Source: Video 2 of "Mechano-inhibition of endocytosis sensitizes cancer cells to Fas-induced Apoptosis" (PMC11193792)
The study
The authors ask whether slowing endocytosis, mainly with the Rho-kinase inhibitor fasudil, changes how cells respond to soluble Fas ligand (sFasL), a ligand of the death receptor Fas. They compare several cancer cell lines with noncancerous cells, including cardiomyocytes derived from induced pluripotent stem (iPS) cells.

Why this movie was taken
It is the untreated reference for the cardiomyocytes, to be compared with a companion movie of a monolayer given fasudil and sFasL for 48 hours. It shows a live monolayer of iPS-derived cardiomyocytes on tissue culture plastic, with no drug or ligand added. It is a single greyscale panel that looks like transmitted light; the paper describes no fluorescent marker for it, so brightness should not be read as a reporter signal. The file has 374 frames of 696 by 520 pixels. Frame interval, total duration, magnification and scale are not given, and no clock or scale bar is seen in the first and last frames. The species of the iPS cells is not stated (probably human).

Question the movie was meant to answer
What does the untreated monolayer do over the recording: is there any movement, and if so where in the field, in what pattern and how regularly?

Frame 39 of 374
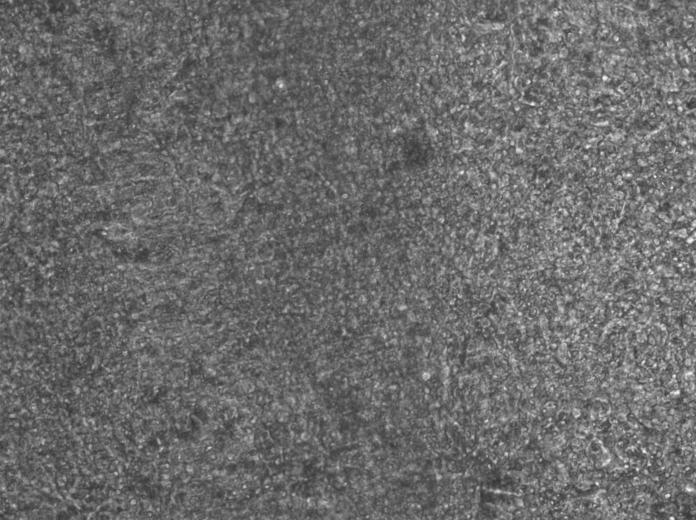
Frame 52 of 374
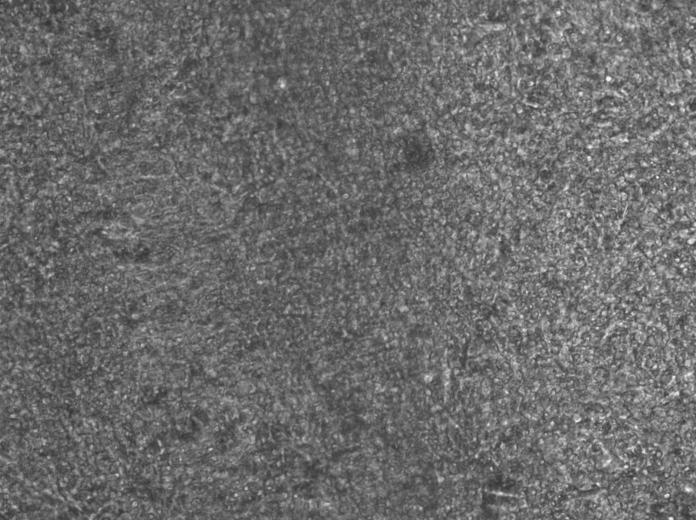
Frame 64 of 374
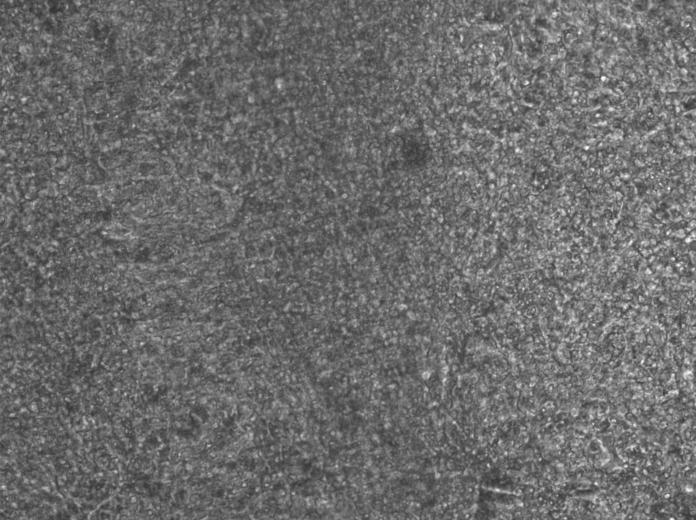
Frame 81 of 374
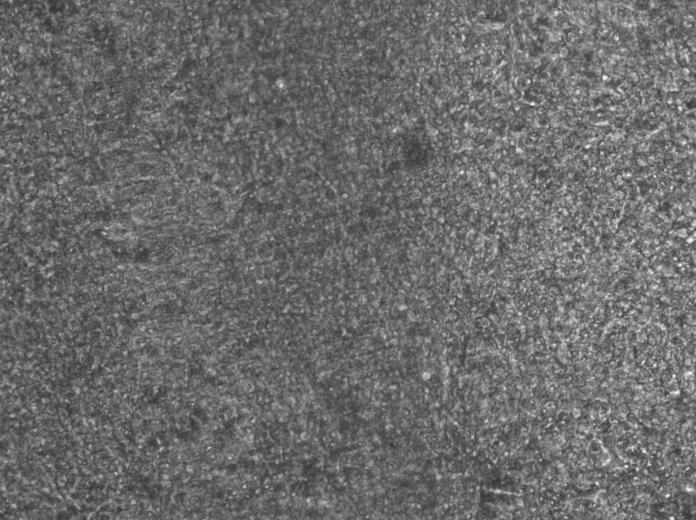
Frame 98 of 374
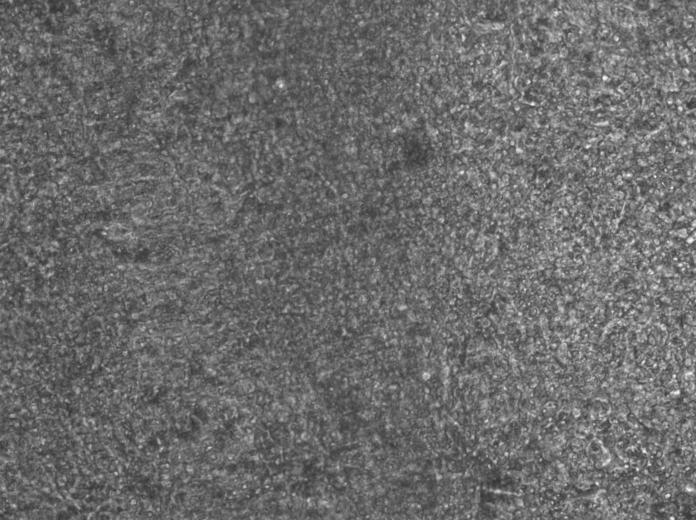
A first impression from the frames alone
Granules seem to travel a loop in each beat instead of going out and back along one line. Seen: the kymograph line runs across the main direction of pull. In the first phase its texture is mostly replaced, as granules cross the line sideways. Bands then sit slightly to one side of rest, climb steadily past rest to the other side, and return. In the close-up, a bright granule is displaced mainly away from the smoother half at frame 52. Late in a beat (frames 224 and 226) it lies on the other side of rest and is also shifted at right angles to that axis. The notes describe only back-and-forth motion along one axis. Inference: one contractile centre releasing elastically should make granules roughly retrace their path, whereas a loop suggests at least two pulls in different directions, out of step in time. The second could be neighbouring cells, differently aligned myofibrils or tissue outside the field. The right-angle shift is only a pixel or two, so the loop's shape needs full tracking.

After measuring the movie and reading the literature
Beating heart-cell sheet moves in repeating loops
In one untreated heart-cell sheet, about three quarters of the tracked patches travel round a small closed loop in the same sense in all six beats, while one corner of the view shortens first and other regions shorten later in the beat.

The simplest picture of a beating heart-cell sheet is one centre that pulls its surroundings in and lets them go back along the same line. Three tests of that are missing here: there is no fixed mark on the plastic, no calcium or voltage signal, and no frame rate or scale. What follows is one field of one untreated sheet.

Most of this field does not retrace its path. In 149 of 192 tracked patches the path encloses more area than a synthetic straight path does through the same tracker, with one sense of rotation in 6 of 6 beats (95 clockwise, 54 counter-clockwise). The bright granule goes 3.8 px right and 1.2 px down, crosses rest to 1.8 px left, swings 2.2 px up, and returns. The first reader was right about the loop; it is not special to the refractile half, since 63 of 96 patches in the left half loop too.

The tissue also shortens in sequence. The lower-right corner loses about 4.6% of its area while the other four regions measured are stretched. Some 9-16 recorded frames later the mid-right and upper-left regions fall below their rest area and the corner is slightly stretched. The lower left shortens last. The order holds in all six beats, at strains about 100 times rest scatter. A shift of the dish cannot create strain, so this is the firmest evidence that pulls are out of step, as the first reader inferred. Whether late shortening is active, and why the corner leads, is untested.

Some measurements cut against a grand reading. Whole-field shift holds 52% of the motion. Removing it leaves 121 looping patches and changes the balance of senses; removing linear deformation too leaves only 42. The loops are mainly a broad field motion, so rotation sense is a poor local marker. Dropped frames blur timing, especially in beat 4.

The treated companion movie loops in 42 of 48 patches, with thinner paths; this says nothing about the drug.

The source paper shows only viability for these cells and says that the sheet beats. Multiphasic contraction of such sheets on rigid plastic, with regions shortening and stretching each other in turn, is already reported (PMC9299844), as are multiple starting sites (PMC7511828). The loops look like the two-dimensional form of that: a clean new case of a known kind. A wider field with calcium dye, known timing and a bead fixed to the plastic would test the cause.

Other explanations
1) Stage or dish motion as the whole cause: against it, strain of opposite signs in different regions in 6/6 beats, opposite loop senses, and 121/192 loops left after subtracting mean motion. For it: mean shift is 52% of displacement power and no fixed mark was usable. As sole cause 0.03; as a minor part not excluded.
2) Tracking noise, compression or dropped frames: straight-path control at most 0.19 px2; strains about 100 times rest scatter. 0.01.
3) One centre with lagging recoil: a lag along one axis draws no loop and does not give three regional strain phases. 0.05.
4) Focus or tilt changing how granules look: coherent over many tiles, correlation 0.74-0.94 in 16 px windows; no focus test was possible. 0.05 as main cause.
5) Slow electrical conduction: same order expected. Published speed 0.19-0.23 m/s under pacing (PMC7511828) would cross an assumed 1 mm in about 5 ms, but scale and frame interval are unknown. Counted above as delayed activation (0.25).

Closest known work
Nearest: PMC9299844 (opened in passages). hiPSC-cardiomyocyte monolayers on glass or plastic contract in several phases that differ between neighbouring 100 um squares and across a 3 mm sheet, despite uniform action potentials; this is lost on detachment or soft gel. Their 1D model has strong cells shorten and stretch neighbours, then be stretched in turn. Same: cell type, plastic, multiphasic motion, alternating shortening and stretching. Differs: motion-amplitude traces; no path shape or rotation sense in the passages read.
PMC7511828 (opened in passages): contraction starts at multiple sites in spontaneously beating hiPSC-CM sheets; centre may be passively stretched. Same: out-of-step sites. Differs: no loops in passages read.
PMC12143780 (abstract only): early local contraction stretches the rest of a skeletal fibre.
PMC3984432 (abstract only): single-cell image correlation.
Left as new: only the closed two-dimensional paths and the signed strain sequence for this field.

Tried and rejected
No usable fixed mark: low-change areas were not clearly plastic and the bright bar near (495,492) moves with the sheet. The rest-noise null, which all 192 tiles passed, was too generous; replaced by the straight-path control. An organised rotation map as a tissue property: weakened, as sense depends on mean and affine motion. A claim that the regions are larger than those already published: dropped, PMC9299844 maps 3 mm sheets. Timing from beat 4 alone: cut by the jump at f174. A drug effect (thinner loops, cycle 21-27 frames vs about 54) is not claimed: one field each, frame rate unknown.

